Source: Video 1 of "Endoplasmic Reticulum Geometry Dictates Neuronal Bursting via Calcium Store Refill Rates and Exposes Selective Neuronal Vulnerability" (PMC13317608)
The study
The authors grow cortical neurons (iNeurons) from human induced pluripotent stem cells by switching on NGN2, image calcium in the cytosol and in the ER, and test how calcium stores and ER shape relate to neuronal activity.

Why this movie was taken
It is the baseline recording of an iNeuron culture after 28 days of differentiation, with no drug, electrical stimulation or ER-shape manipulation described. Single panel. Yellow, labelled cyto-Ca2+, is Neuroburst, a genetically encoded cytosolic calcium sensor expressed under a synapsin promoter; it is brighter when cytosolic calcium rises. The wide field holds many cells and their processes. The printed clock reads 34.32 s in the first usable frame and 57.09 s in the last; many of the file's frames are repeats. The methods give 3.33 Hz with a 4x objective for whole-network recordings, probably including this one. Scale bar 300 µm.

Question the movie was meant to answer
Does cytosolic calcium in an untreated iNeuron culture change over time, and if so, how are any changes distributed across cells and time?

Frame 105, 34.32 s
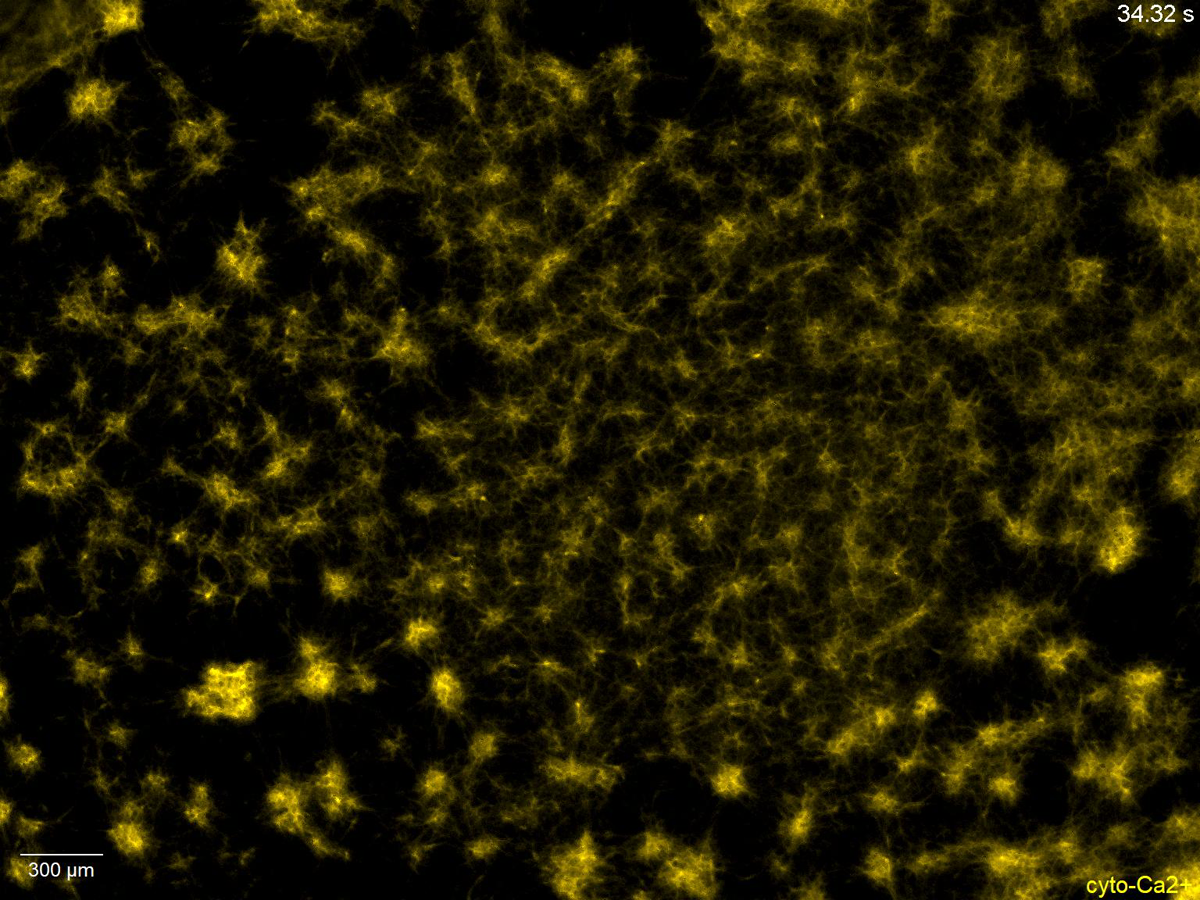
By 28 days, these NGN2-induced human neurons have gathered into many clusters of cell bodies joined by a dense web of axons and dendrites. In the more open part of the culture, bundles of processes bridge neighbouring clusters, while elsewhere the neurites form an almost continuous mesh, so there is a physical route for activity to spread. NGN2 neurons are known from other work to be mainly glutamatergic and to form excitatory synapses as they mature. When such a neuron fires, voltage-gated channels, and to some extent glutamate receptors, admit calcium. The ER can add to the rise by releasing calcium or limit it by taking calcium up through SERCA, while plasma-membrane pumps and exchangers help restore the low resting level. Neuroburst follows the cytosolic side of this traffic, and the recording asks whether an undisturbed network generates calcium changes by itself, and whether cells change alone or together.

The network is already partway up a burst at this moment. An opening burst peaked near 15.8 s and decayed to a nearly dark field; a few scattered cell bodies then brightened, clusters began to glow at 33.66 s, and by now cytosolic calcium is climbing steeply in clusters and fine processes alike. The signal is strongest in compact clusters, but that need not mean higher calcium there, because stacked cell bodies and greater sensor expression also raise it.

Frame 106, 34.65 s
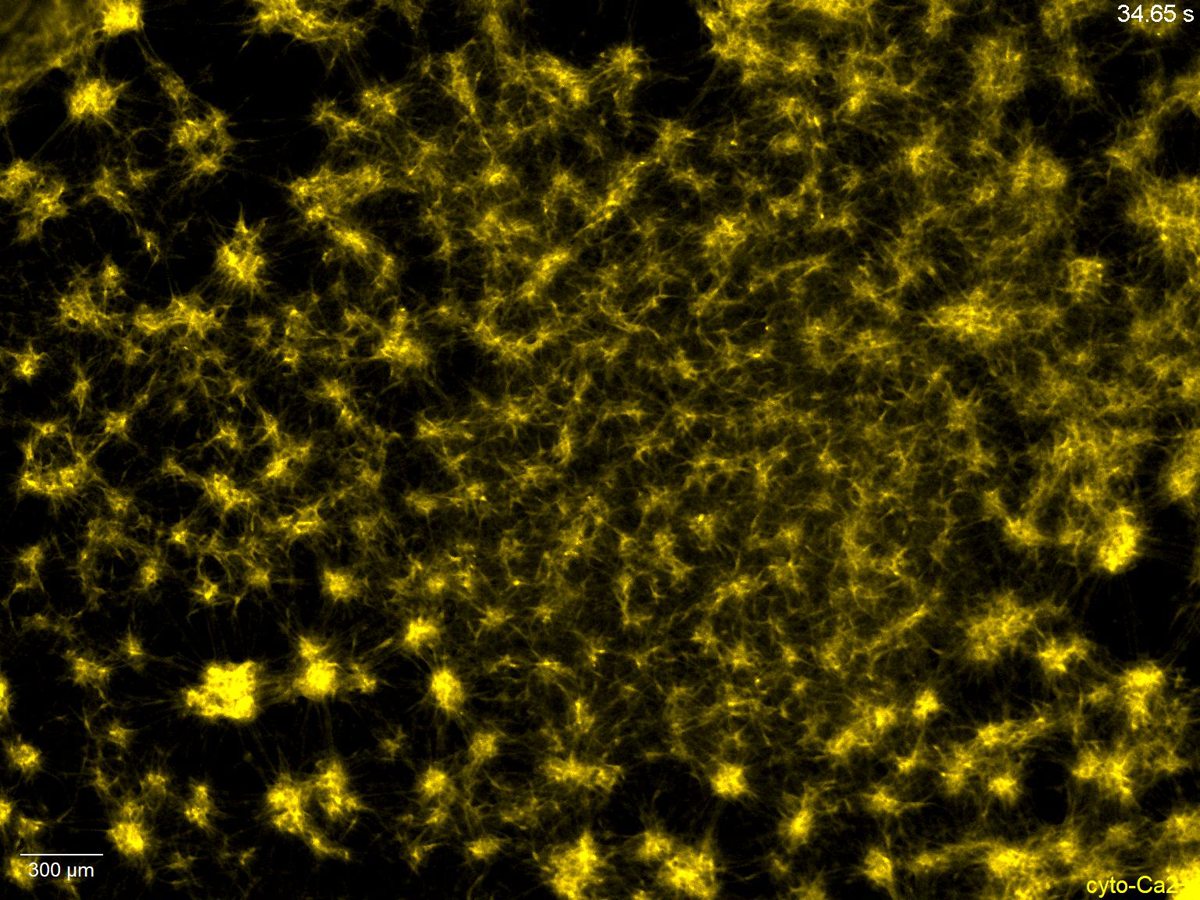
The burst that began in the preceding samples is still rising steeply: over another third of a second, cytosolic calcium climbs in neurons across the whole field, in clusters, the mesh between them and the bridging processes. Fine neurites that were barely detectable now stand out, even where they cross nearly cell-free gaps. Too little time has passed for growth, so the same processes are probably filling with calcium. Their high surface-to-volume ratio would let entry through voltage-gated channels raise it quickly.

The field is over 4 mm wide, and its regions reach half of their rise within about 0.3 s of one another. Calcium diffusion is far too slow for that, and even the roughly 1 mm/s of a modelled ryanodine-receptor wave in a dendrite (PMC6045568) would need several seconds. Action potentials relayed through excitatory synapses are the likely coordinator, with ER release at most adding locally. No origin or direction can be resolved at this frame rate. A brief illumination change could also brighten everything, so the decay will be informative.

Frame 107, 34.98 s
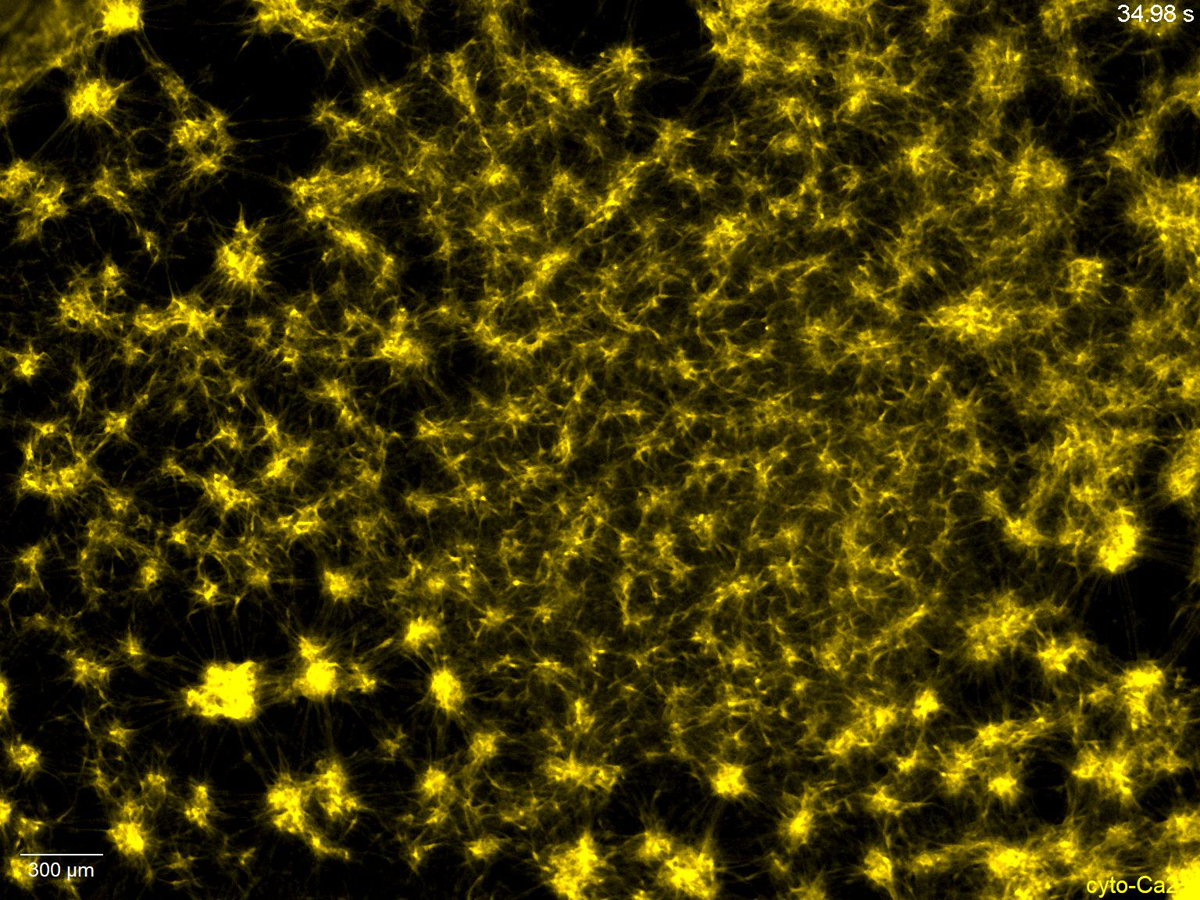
The burst is still building: cytosolic calcium stays high across the network and climbs a little further, with clusters brightening and thin processes standing out more clearly, including bundles fanning from clusters across the nearly cell-free gap. The same structures brighten in place, and no front travels across the field, so the neurons are probably all in the later part of one shared rise.

Neurons firing repeated spikes during a network burst would keep admitting calcium faster than SERCA, plasma-membrane pumps and exchangers remove it. Cell bodies, with more volume per membrane area, should fill more slowly than neurites. Some of the climb may instead be the sensor catching up, since genetically encoded indicators typically lag behind calcium by tens to hundreds of milliseconds. ER release could also contribute, but the cytosolic signal cannot separate it from entry.

Persistence into a second sample argues against a one-frame illumination flash, though a slower lamp change remains possible until the decay is seen.

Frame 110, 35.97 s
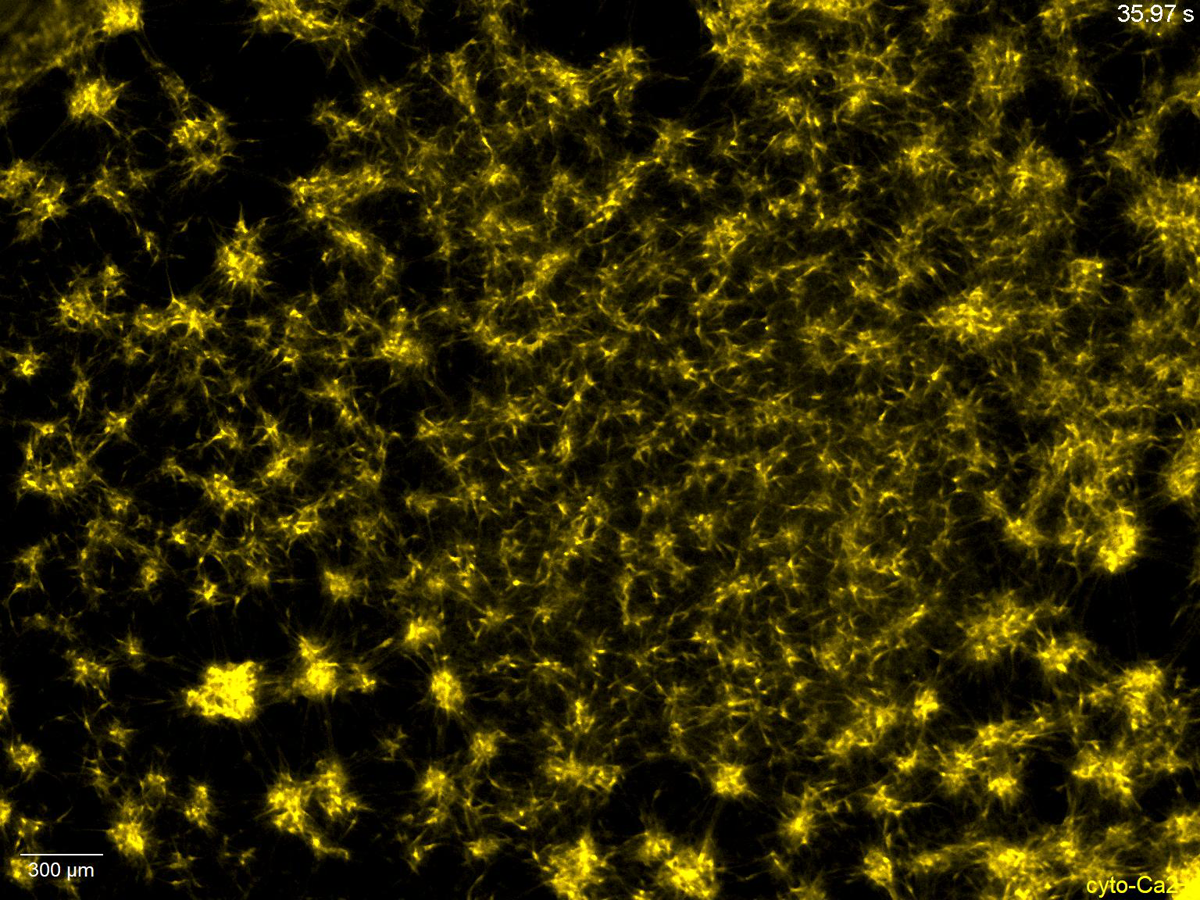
The burst peaks within this interval, at about 35.3 s, and neurons across the whole field are now clearing calcium together. From the first faint glow in the clusters the climb took about 1.6 s; the signal then turns over smoothly and by 35.97 s has lost about a quarter of its peak. Such a shared turn fits spiking that has largely stopped, so that removal by SERCA, plasma-membrane pumps and exchangers outpaces entry. Slow release of calcium from the sensor probably stretches the decline.

Fine processes fade most, including those fanning from clusters across nearly cell-free gaps, while cell bodies and what are probably their thicker proximal neurites stay brighter. Thin neurites have more membrane per volume, so extrusion should empty them faster, though clipped display in clusters and low signal in fine processes could exaggerate this contrast. The graded decay makes a lamp artefact less likely. What ended the firing is not visible; a model matched to recordings of NGN2 networks uses synaptic depression and a slow afterhyperpolarising potassium current (PMC10444571). Calcium is still far above its pre-burst level.

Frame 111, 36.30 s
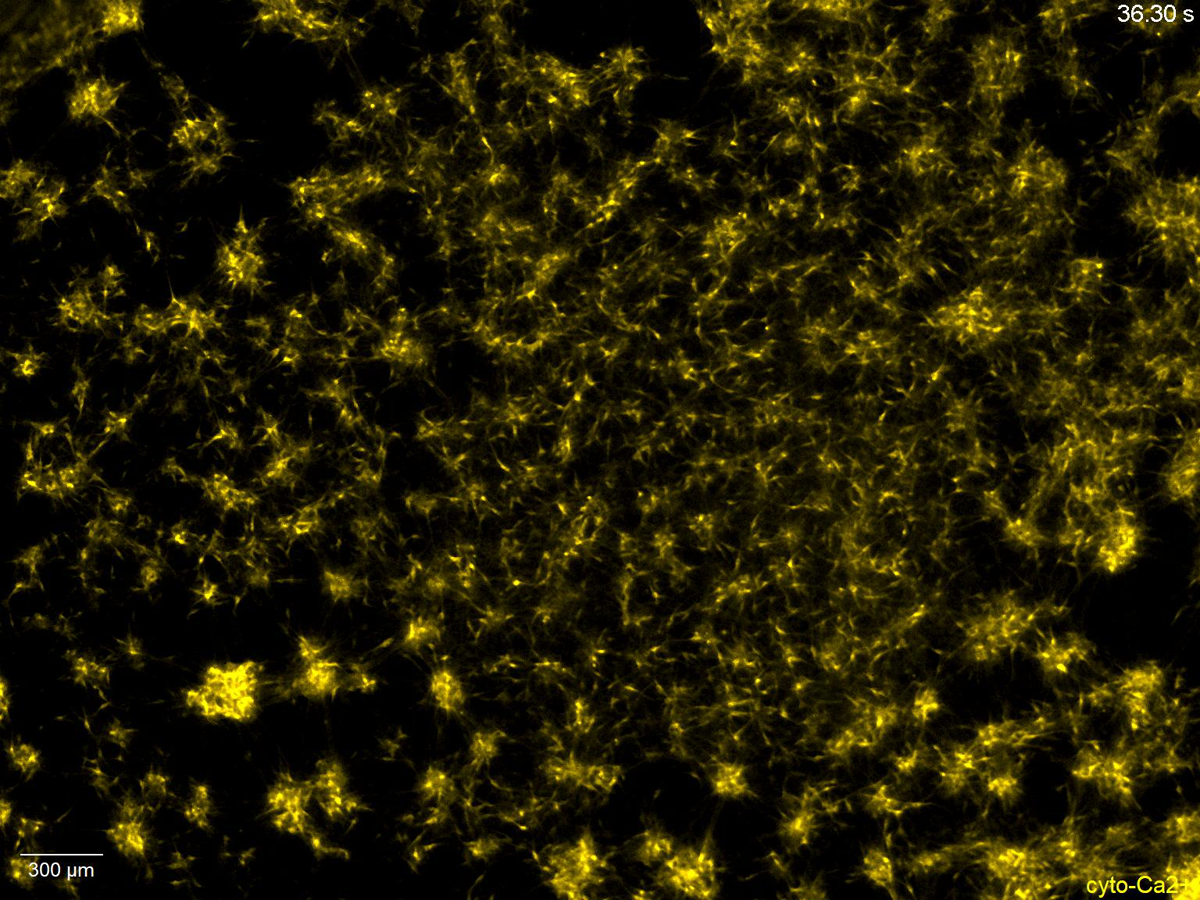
The neurons are still clearing calcium together: over another third of a second, Neuroburst loses more than a quarter of its remaining signal in clusters, mesh and bridging processes alike, and no cell or group visibly brightens against the trend. This is the steepest part of the decline. With no sign of renewed firing on this scale, the network is probably in the quiet period after its burst, when depleted transmitter and calcium-activated potassium currents would make another round of spiking harder to start.

The fine processes radiating from clusters over nearly cell-free ground have almost dropped out of view. The densest cluster is fading as well: individual bright cell bodies and darker gaps now show within what was a nearly solid, clipped patch. Its neurons are therefore clearing calcium too, and clipping probably hid part of their earlier decline, so the contrast with thin neurites may be smaller than it looked. Whether SERCA is refilling the ER or plasma-membrane extrusion dominates cannot be told from the cytosolic signal.

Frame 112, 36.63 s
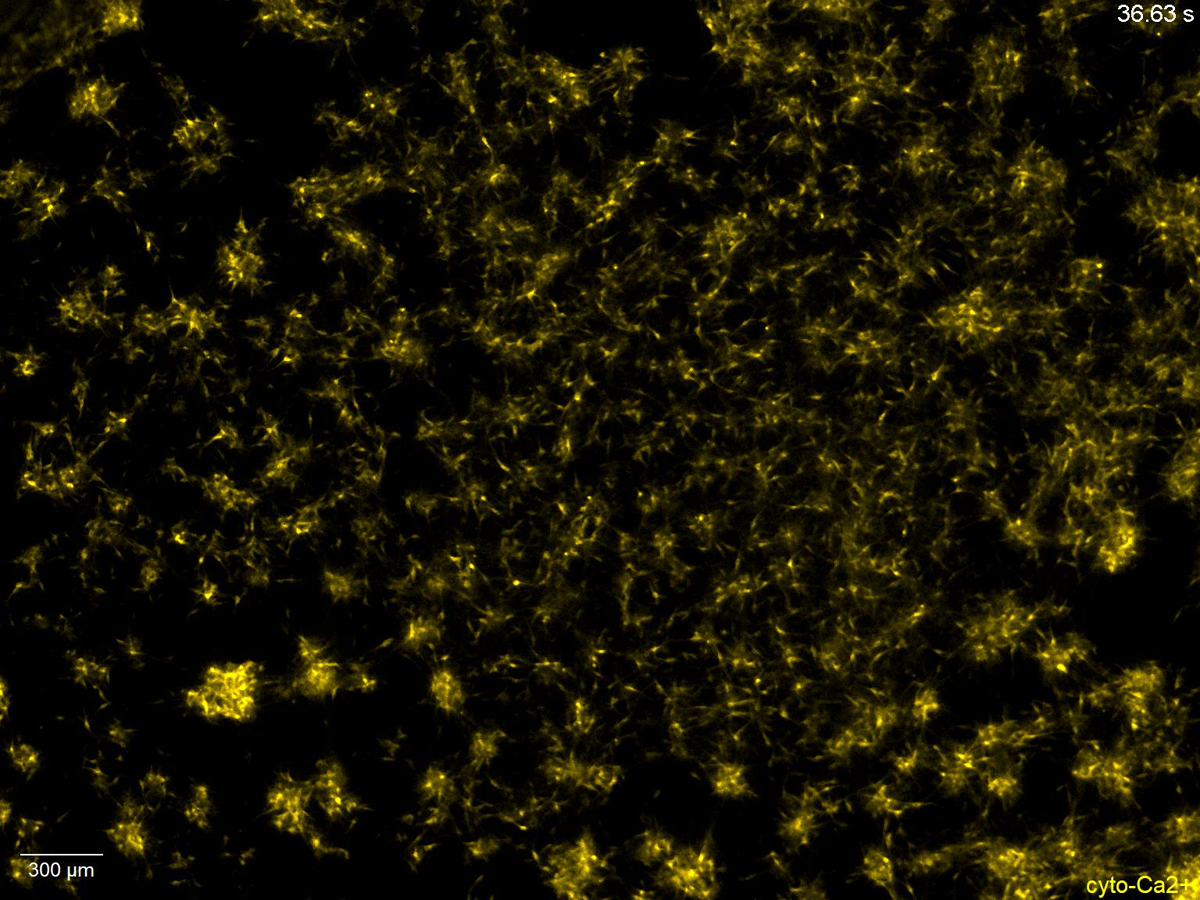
The neurons are still clearing calcium, and nothing has restarted the burst: Neuroburst drops again in clusters, mesh and processes across the field, with no cell or group visibly brightening against the fall. Recovery needs no signal passing between cells. Each neuron removes its own calcium, so the shared decline probably means that burst firing stopped at nearly the same time everywhere and that the cells have broadly similar pumps, exchangers and SERCA activity. Sparse single spikes could be hidden at this magnification and sampling rate. The sensor's own slow calcium release would also make the decays look alike.

The diffuse signal between clusters thins further, leaving cell bodies and short, thick processes as the main visible structures. In the densest cluster, separate bright profiles and darker gaps are now clearer, which supports the earlier view that display clipping hid part of its decline. Fine neurites that have dropped out of view are still there, with calcium probably too low to register at this display setting.

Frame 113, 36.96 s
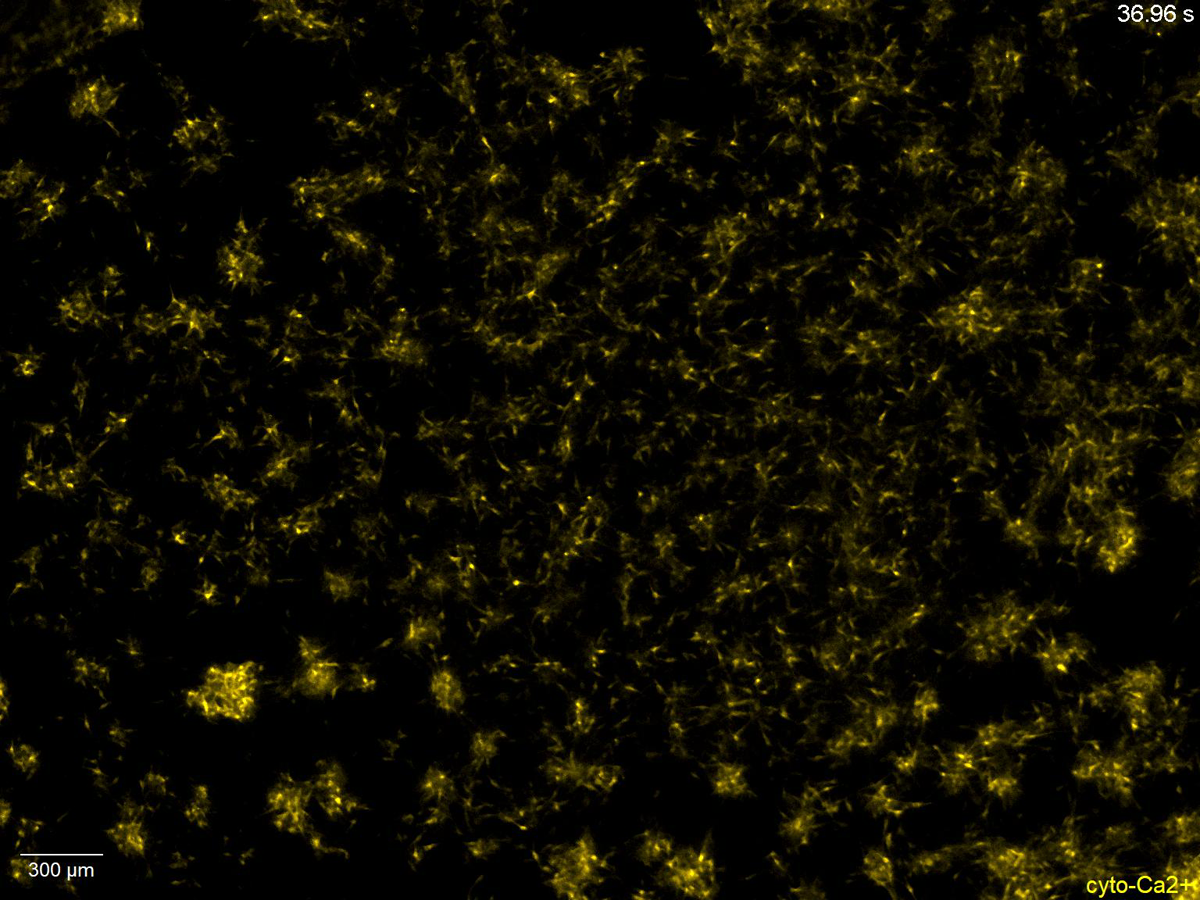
The neurons are still recovering from the burst. Neuroburst dims again across clusters and mesh, including the faint bridge between the densest cluster and its neighbour, and no cell visibly reverses the trend. About 1.7 seconds after the peak, calcium is still falling, so removal continues to outpace entry. This tail would fit a large load from many spikes: cytosolic buffers give calcium back as pumps lower the free level, and mitochondria that took some up may be releasing it slowly. Slow sensor kinetics could also account for part of it.

The cell bodies that were brightest one sample ago remain the brightest, all of them dimming in place. They are therefore unlikely to be still bursting; they may carry more sensor, be thicker, or clear the burst's calcium more slowly than their neighbours, and brightness at one stage of the decay cannot rank these.

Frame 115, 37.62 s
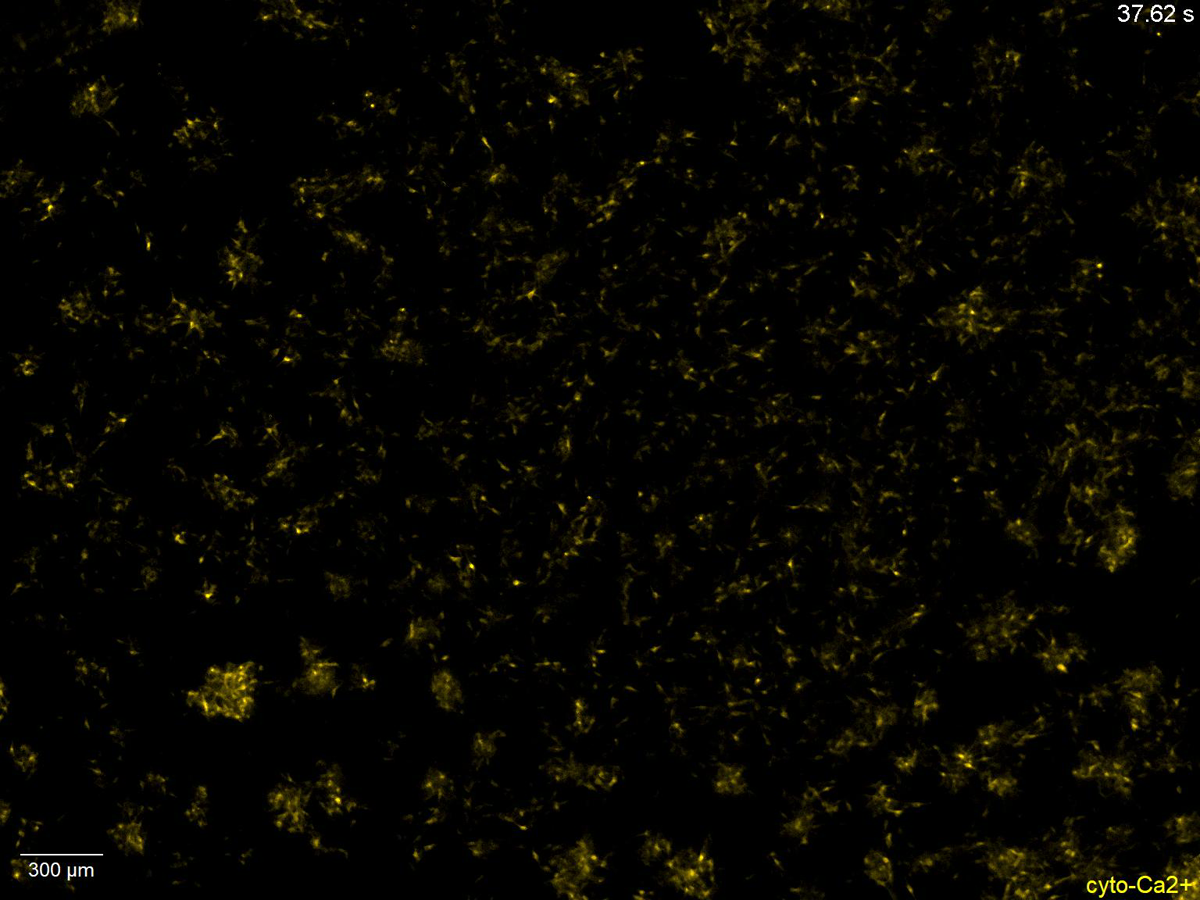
The neurons have brought cytosolic calcium down far enough that the network signal has broken up into separate cells. Neuroburst falls over both samples of this interval, in every region and with no rebound, to about a tenth of its peak 2.3 s after that peak. The mesh loses most: between clusters, mainly isolated cell bodies and short stubs of process remain, while the same bright cells and the densest cluster persist. Those survivors dim in place, so they are probably neurons that still hold burst calcium because they clear it more slowly, or that have more sensor or more stacked cytoplasm, rather than cells still bursting.

Cell bodies emptying after thin neurites is what geometry predicts, since a soma has little membrane for its volume. With entry low, SERCA can return some of the load to the ER while plasma-membrane pumps and exchangers export the rest, which would restore the contrast for the next burst; the split remains unseen. Because calcium is still falling, the resting level has not been reached.

